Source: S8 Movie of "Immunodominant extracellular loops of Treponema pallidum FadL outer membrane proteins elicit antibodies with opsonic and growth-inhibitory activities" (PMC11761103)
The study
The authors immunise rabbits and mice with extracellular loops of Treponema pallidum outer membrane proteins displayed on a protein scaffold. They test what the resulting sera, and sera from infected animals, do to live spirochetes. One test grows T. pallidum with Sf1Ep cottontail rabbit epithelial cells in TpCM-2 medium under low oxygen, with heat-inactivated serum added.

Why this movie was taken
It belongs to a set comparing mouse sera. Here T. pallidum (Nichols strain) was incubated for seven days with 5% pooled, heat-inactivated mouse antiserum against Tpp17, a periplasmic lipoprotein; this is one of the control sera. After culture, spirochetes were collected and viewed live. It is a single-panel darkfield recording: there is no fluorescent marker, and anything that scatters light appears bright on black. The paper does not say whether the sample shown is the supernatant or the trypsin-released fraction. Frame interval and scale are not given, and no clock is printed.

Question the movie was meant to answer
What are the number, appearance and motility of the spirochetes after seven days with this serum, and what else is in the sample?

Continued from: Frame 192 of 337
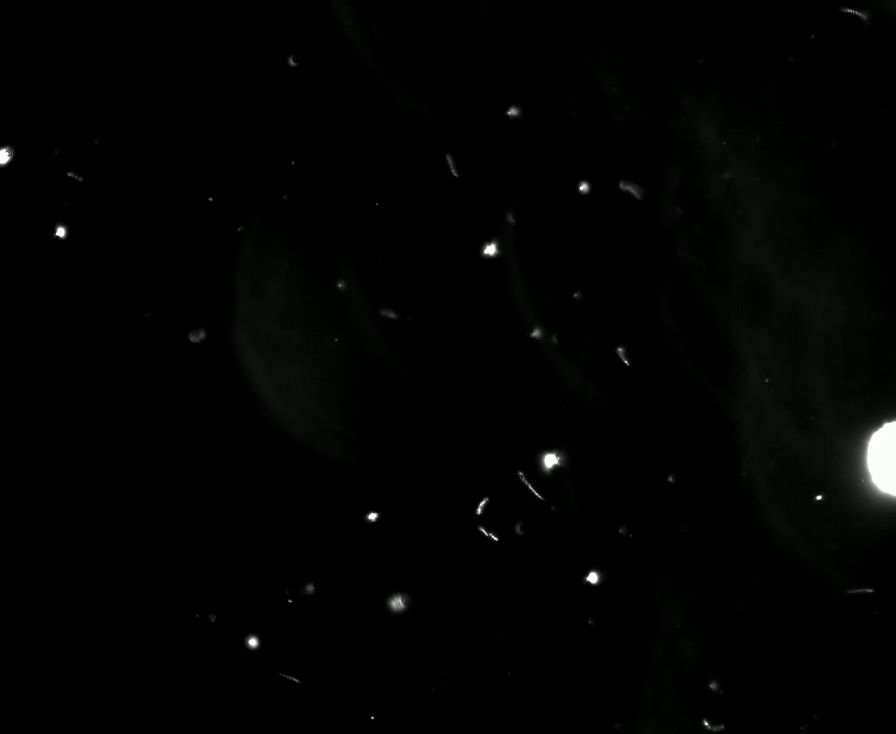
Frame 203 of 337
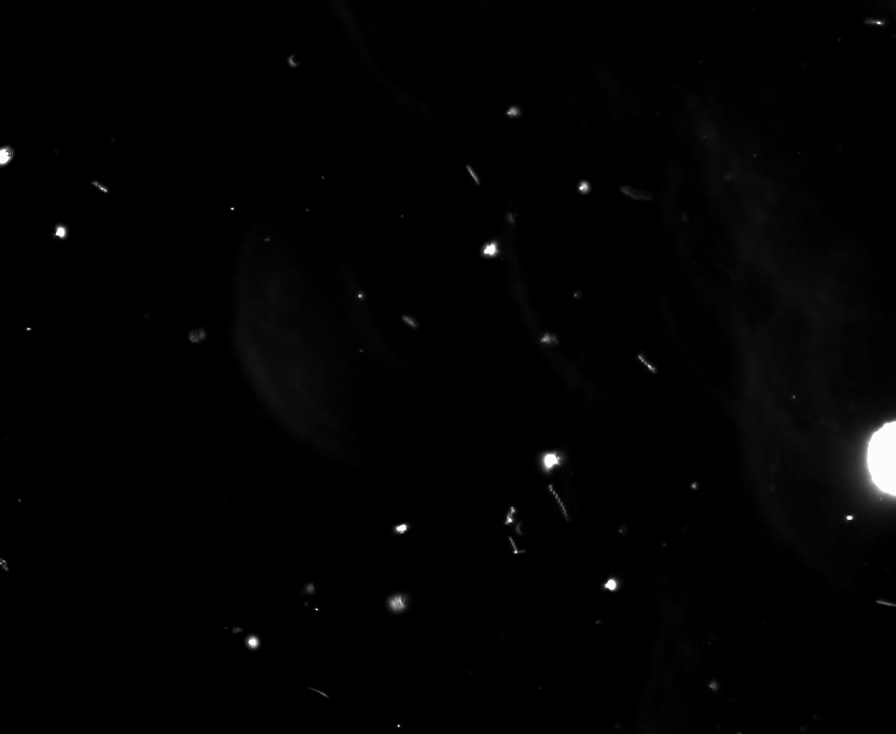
The bent spirochete of the drifting pair turns its elbow over again, which adds another half-turn to the rolling cycle, about 15 frames after the last. From an open, tilted rod it folds into an L, but now the trailing limb is steep and the short leading limb kinks away on the opposite side from the last elbow. The kink lasts while the limb foreshortens, as it would when a fixed bend faces sideways and the body tips a little.

Its neighbour, which had kept one arc, now changes into an irregular zigzag as its arc fades. A curved helix seen edge-on loses its arc and shows its own turns as a zigzag, so a slow roll of this cell is the simplest explanation; flagella deforming the cylinder could add to it. If so, the neighbours turn at very different speeds in nearly the same flow.

The long cell steepens, bows slightly and straightens with its coils clear. The tethered cell stays put but fades, adding little. The drifting cells still advance about as far as the faster particles, so swimming remains unshown.

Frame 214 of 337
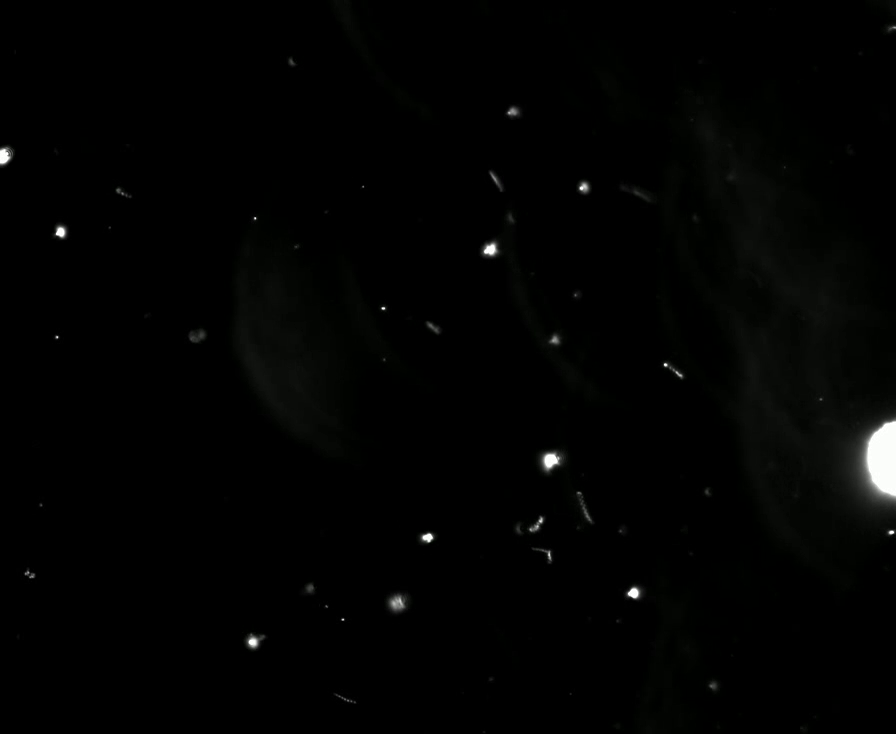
The bent spirochete of the drifting pair completes another half-turn, and this one fits simple rolling especially well. Its steep trailing limb and flat leading limb line up into an almost straight rod, then fold the opposite way, with the trailing limb nearly flat and the leading limb turned down. The line joining its two ends hardly changes direction, so a persistent bend turning about that line explains both limbs. Periplasmic flagella probably drive the roll; shear on a passive bent cell remains possible.

Its neighbour leans over as its zigzag opens into a beaded body hooked at the lower end, now curved to the opposite side from its earlier arc. That supports a slow roll of this cell too, many times longer per half-turn than its partner's. It slips past a stationary faint object without sticking. The long cell loses and regains visible coils, which fits rolling or small focus changes around an intact helix. The tethered cell stays put while bowing and straightening. Drifting cells still roughly match the particles, so swimming remains unshown.

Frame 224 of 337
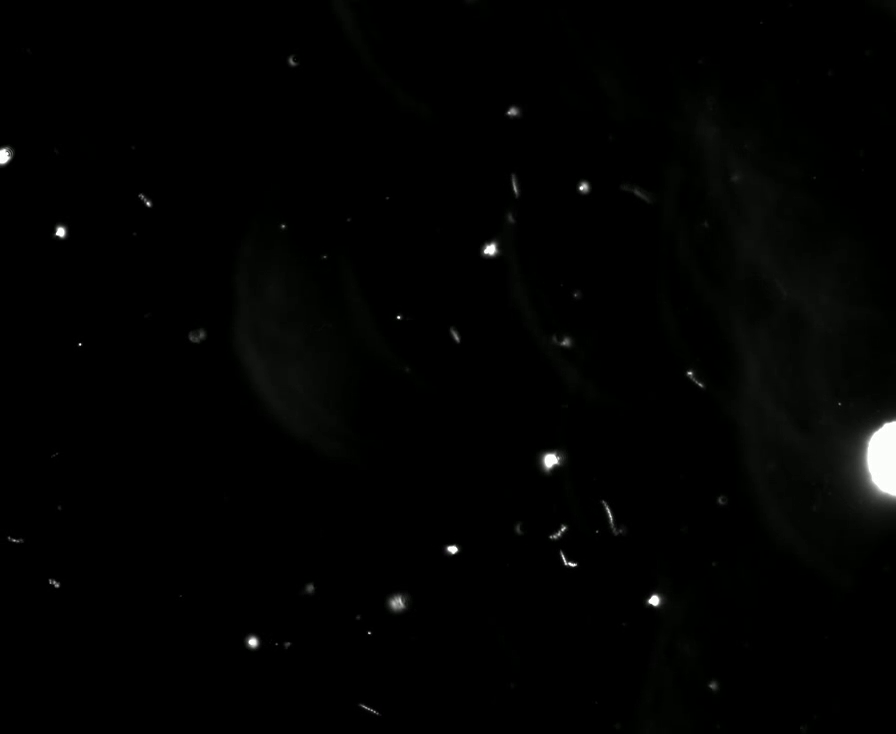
The bent spirochete of the drifting pair makes another half-turn, and the regularity now strengthens the case for rolling. Its flat trailing limb and downturned leading limb swing into an almost straight, slightly kinked rod, then refold into an L with the trailing limb steep and the leading limb kicked out flat. Over the last six half-turns the elbow has changed sides every 11 to 16 frames, a full turn in about 30. Steadily turning periplasmic flagella would probably give such a rhythm, but constant shear could also turn a passive bent body regularly.

The long cell straightens, then bows, while its tilt hardly changes; its bow has been reversing about twice as often as the elbow, although the two cells drift at similar speed. The beaded neighbour only leans a little further and keeps its irregular bends, so it does not share either cycle. The tethered cell stays put, arching slightly. Another spirochete near the upper cluster swings almost upright, which flow alone could cause. The drifting cells still travel about as far as the faster particles, so swimming headway remains unshown.

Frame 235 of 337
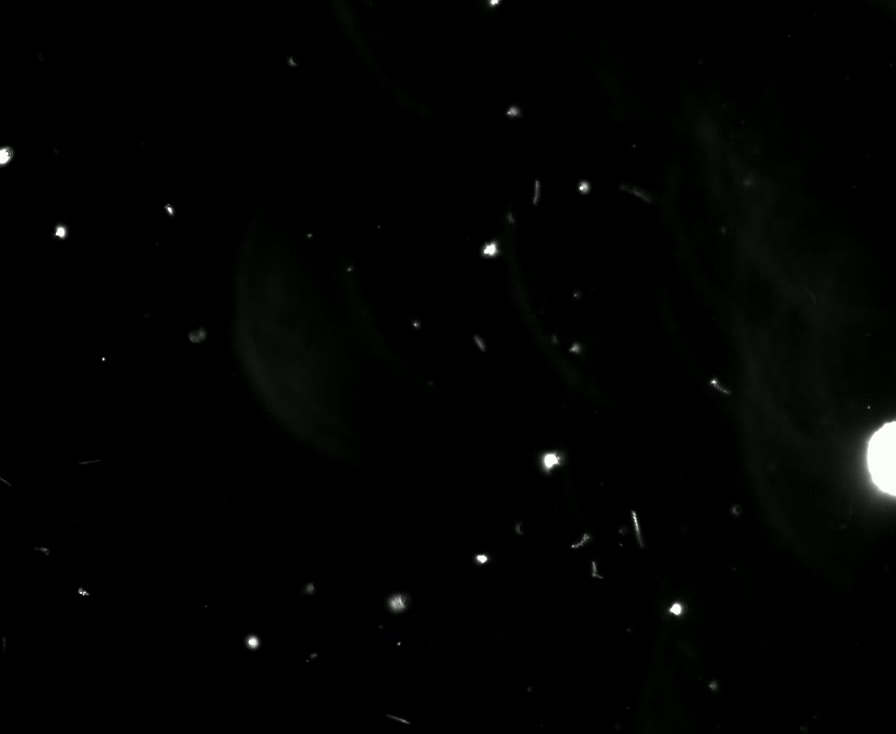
The bent spirochete of the drifting pair keeps its L through this interval, with the trailing limb steep and the short leading limb out flat, while both limbs shorten and dim. This is not yet a pause: the elbow changed sides near frame 222, and earlier half-turns took 11 to 16 frames, so the next one is only just due. The shortening and dimming suggest the body is also tipping out of the focal plane, which a roll driven by periplasmic flagella and a passive turn in shear would both allow.

Its neighbour's irregular bends ease into a smoother, shallow arc, as a flexible helix would allow, though a changed viewing angle could do the same. The long cell straightens, bows and straightens again at nearly constant tilt, still the pattern expected of rolling or undulation.

Upstream, a beaded rod shrinks to a bright spot, probably pivoting end-on. The tethered cell stays put and flattens slightly. Drifting cells still only match nearby particles, so swimming headway remains unshown.

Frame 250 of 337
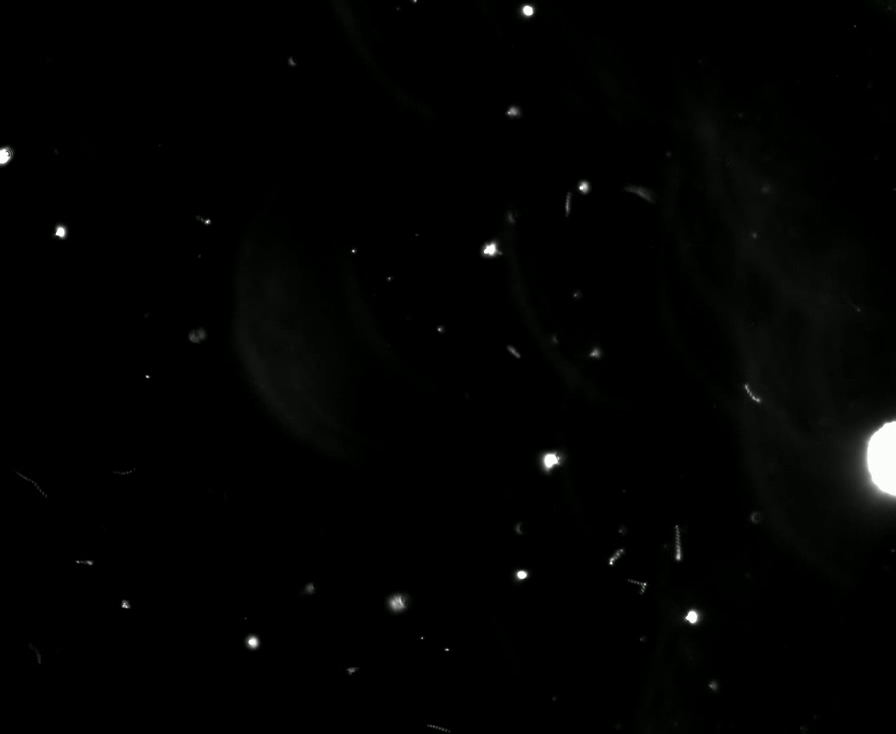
The bent spirochete of the drifting pair makes its next half-turn, about 19 frames after the last, so its roll has slowed slightly but not stopped. Its L opens quickly into a nearly straight, tilted rod, then refolds with the trailing limb flat and the leading limb turned down, the shape expected half a turn later. The leading limb then tucks back past a right angle while coils stay visible along both limbs, so the elbow is a bend in an intact helix and not a break. Periplasmic flagella turning a little more slowly could explain the delay; a passive bent cell moving into weaker shear could too.

Its neighbour straightens and steepens, and its arc passes back to the other side. The long cell bows, then stands upright, and its brighter end switches from upper to lower, probably as it tips through focus. Nearer the large scatterer, a cell extends from a bright-ended stub to a beaded rod and curves. The tethered cell stays put and arches. Drifting cells still match the faster particles, leaving swimming headway unshown.

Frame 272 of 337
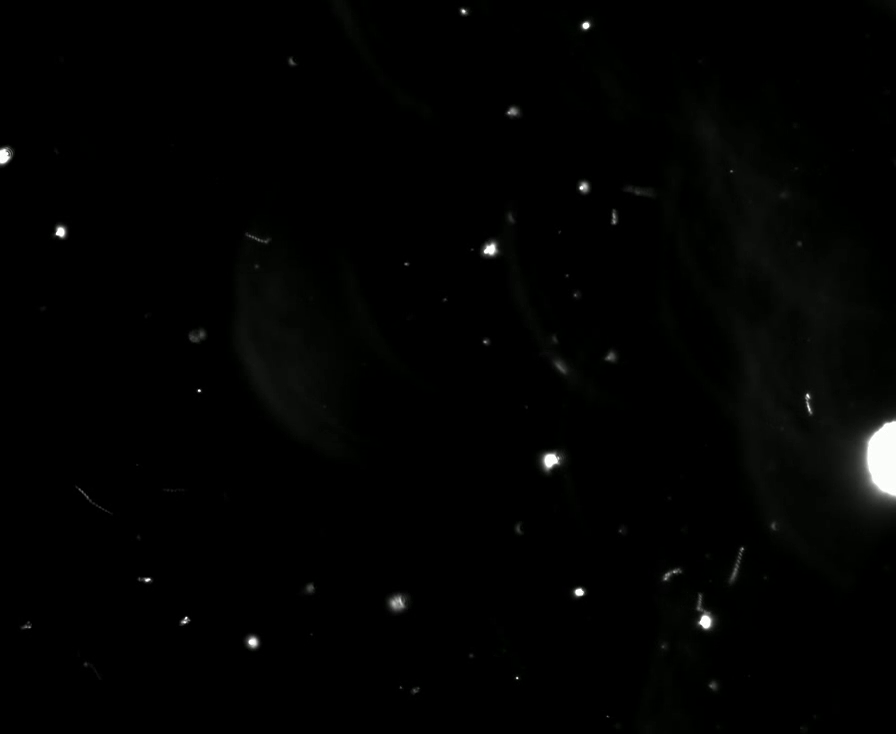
The bent spirochete of the drifting pair rolls through another half-turn: its tucked elbow opens into a tilted rod, then refolds with the trailing limb steep and the leading limb kicked outward, returning to the shape of one full turn earlier. This half-turn again took about 19 frames, so the roll is slower than before but still going. Its leading limb now reaches the glare of a large bright particle, which had been drifting along with the cells and is now coming to rest, probably on the glass. Flow explains the approach, because a faster free particle covers about the same distance, and overlap at different depths is as likely as contact.

Its neighbour leans over and opens into a broader, irregular arc, while the long cell swings past upright with its coils clear. Upstream, a second long cell kinks to one side, straightens and kinks to the other along an unchanging axis, as a rolling body would. Another spirochete extends from a bright spot into a slightly bent rod, probably after pivoting from end-on. The tethered cell stays put, alternating between arched and flat, which still favours activity of its own. Swimming headway remains unshown.

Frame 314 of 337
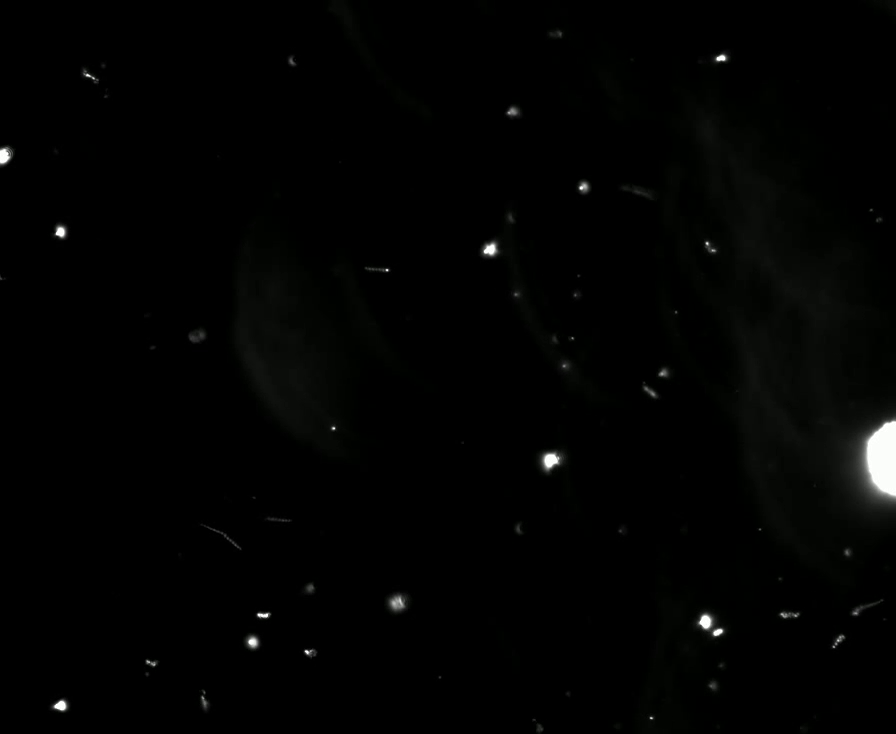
The bent spirochete of the drifting pair slips past the bright particle without sticking, so the overlap was a passing one. The particle itself has stopped and now holds its place. Once past, the cell opens into a tilted rod, shrinks to a compact fold, reappears as a caret, then becomes a beaded rod tilted the opposite way. Its axis has swung as well as its elbow, so it is now pivoting, not only rolling. Flow disturbed around the particle, or brief contact, could have tipped it; flagellar bending probably adds to this.

Upstream, the second long cell flips its kink from one side to the other about every nine frames while its axis and length hardly change. It gives one of the clearest rolling rhythms so far, probably driven by its flagella. Nearer the upper cluster, a rod arches, sags and arches again before straightening.

The neighbour of the bent cell straightens, then flattens into an irregular beaded body. The first long cell leans steadily over and ends with one end bent, as a flexible helix would. The tethered cell stays put. A free particle passes the same stuck one and covers about the bent cell's distance, so swimming headway remains unshown.

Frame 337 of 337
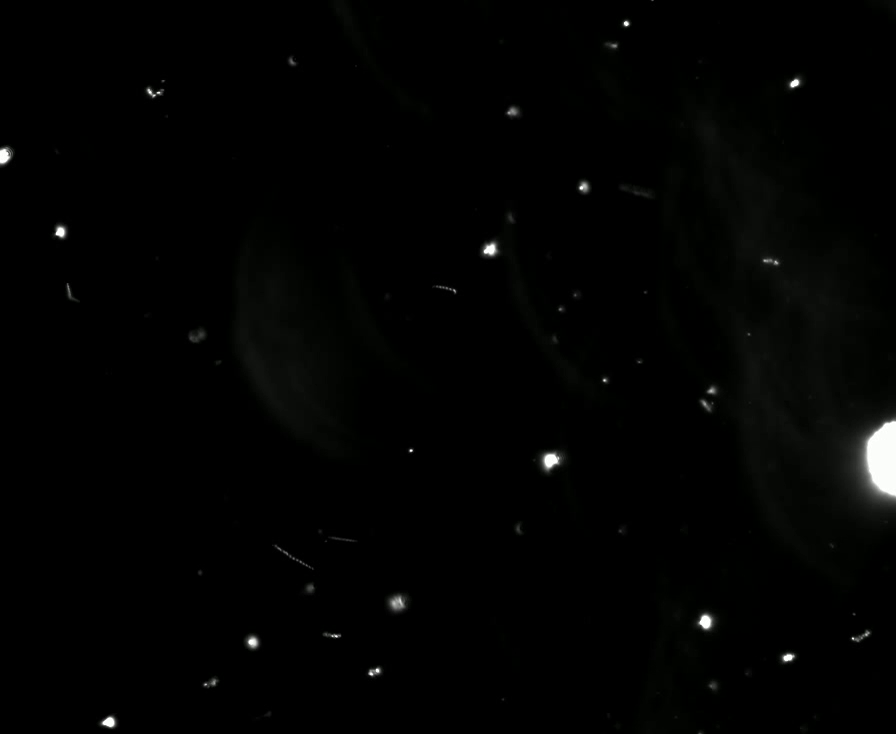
Spirochetes are still flexing as the movie ends, and an upstream cell gives a clear example. The rod near the upper cluster sags, straightens, then arches the opposite way with its coils visible, while its axis tilts only slightly. The longer cell below it goes on flipping its kink from side to side every seven to eleven frames, straightening between, and ends evenly beaded. Periplasmic flagella rolling or undulating the body probably cause both changes, though shear on passive bent cells is not excluded. The tethered cell stays put as it tilts, curves and ends nearly straight.

The bent cell of the drifting pair swings more upright before it and the long cell leave the field. Its neighbour folds into a shallow V and matches a free particle's distance, so swimming headway remains unshown.

After seven days with anti-Tpp17 serum, this field holds separate, coiled, probably motile spirochetes among debris, as expected if antibodies cannot reach a periplasmic target. Growth cannot be judged without starting counts or comparison sera.

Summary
*Treponema pallidum* moves by turning flagella inside its periplasm, which rolls and bends the helical cell. Because Tpp17 also lies beneath the outer membrane, antibodies against it should not reach their target on an intact cell. Frame numbers are the only times available.

At frame 1, about ten separate spirochetes lay in or near focus, many with regular coils. Flow then carried most of them along with free particles, apart from a jolt around frames 23–25. Drifting spirochetes and particles moved at the same median speed and in the same direction. On top of this drift, cells bowed, straightened and pivoted. One bent cell turned its elbow over every 10–19 frames from about frame 100 to 260, without stopping, and pivoted near a particle that had just stuck by 314. A long cell reversed its bow with a cycle of about 16 frames, a second long cell (260–337) about 18, and a short cell (80–160) about 9. The bent cell's neighbour reversed its arc only near frames 119, 207, 249 and 323. A tethered cell kept its place from frame 1 to 337 while changing outline. Coiled cells were still flexing at the end.

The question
The movie answers partly. Roughly 10–13 spirochetes are visible at a time (frames 1, 112, 224, 337), but flow replaces them, so this is neither a total nor a measure of growth. Most resolvable cells are separate and helical, and brief overlaps came apart without clumping. Motility is probable. Neighbours in similar flow turn at rates differing several-fold, and in the paper's companion movies with slower drift (syphilitic mouse serum, BamA-loop antiserum) some cells reverse their bends about as often, if frame rates match. Shear on passive bent cells is therefore a weaker explanation, though not excluded, and swimming headway is not shown. The sample also holds free and stuck particles, probably debris, and one very large scatterer, possibly a rabbit cell or fragment. Single frames of companion movies hold about five cells (syphilitic serum) or about a dozen or more (normal mouse serum, BamA-loop antiserum); such fields cannot rank the sera. In this culture system about 90% of treponemes normally adhere to the rabbit cells (PMC6020297), so the sampled fraction matters. Judging the serum needs starting counts and replicate counts.

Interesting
1. Each spirochete keeps its own rolling rhythm, with cycles near 9, 16, 18 and 30 frames, while one barely turns. Flagellar drive may differ between cells, or shape and depth may set how each turns. Confidence is high for the rhythms, moderate for flagellar drive. Test: record in still, viscous medium at a known frame rate, beside immobilised cells.

2. One spirochete stayed in place throughout while changing shape, sometimes within one to three frames. It may be attached by an adhesin at one end, or caught on debris. Attachment is fairly certain, its mechanism unknown. Test: vary the flow and coat glass with fibronectin or laminin, with and without antibodies that block adhesins.

3. At least four cells appear about 1.5 to 2 times as long as many of their neighbours (two in frames 1–120, the long cell of the trio, and the second long cell after 235). They could be nearing division, as expected of cells multiplying by binary fission, but tilt shortens cells in projection, so confidence is low. Test: measure lengths in three dimensions, label DNA and new peptidoglycan, and look for a midcell constriction by cryo-electron tomography.

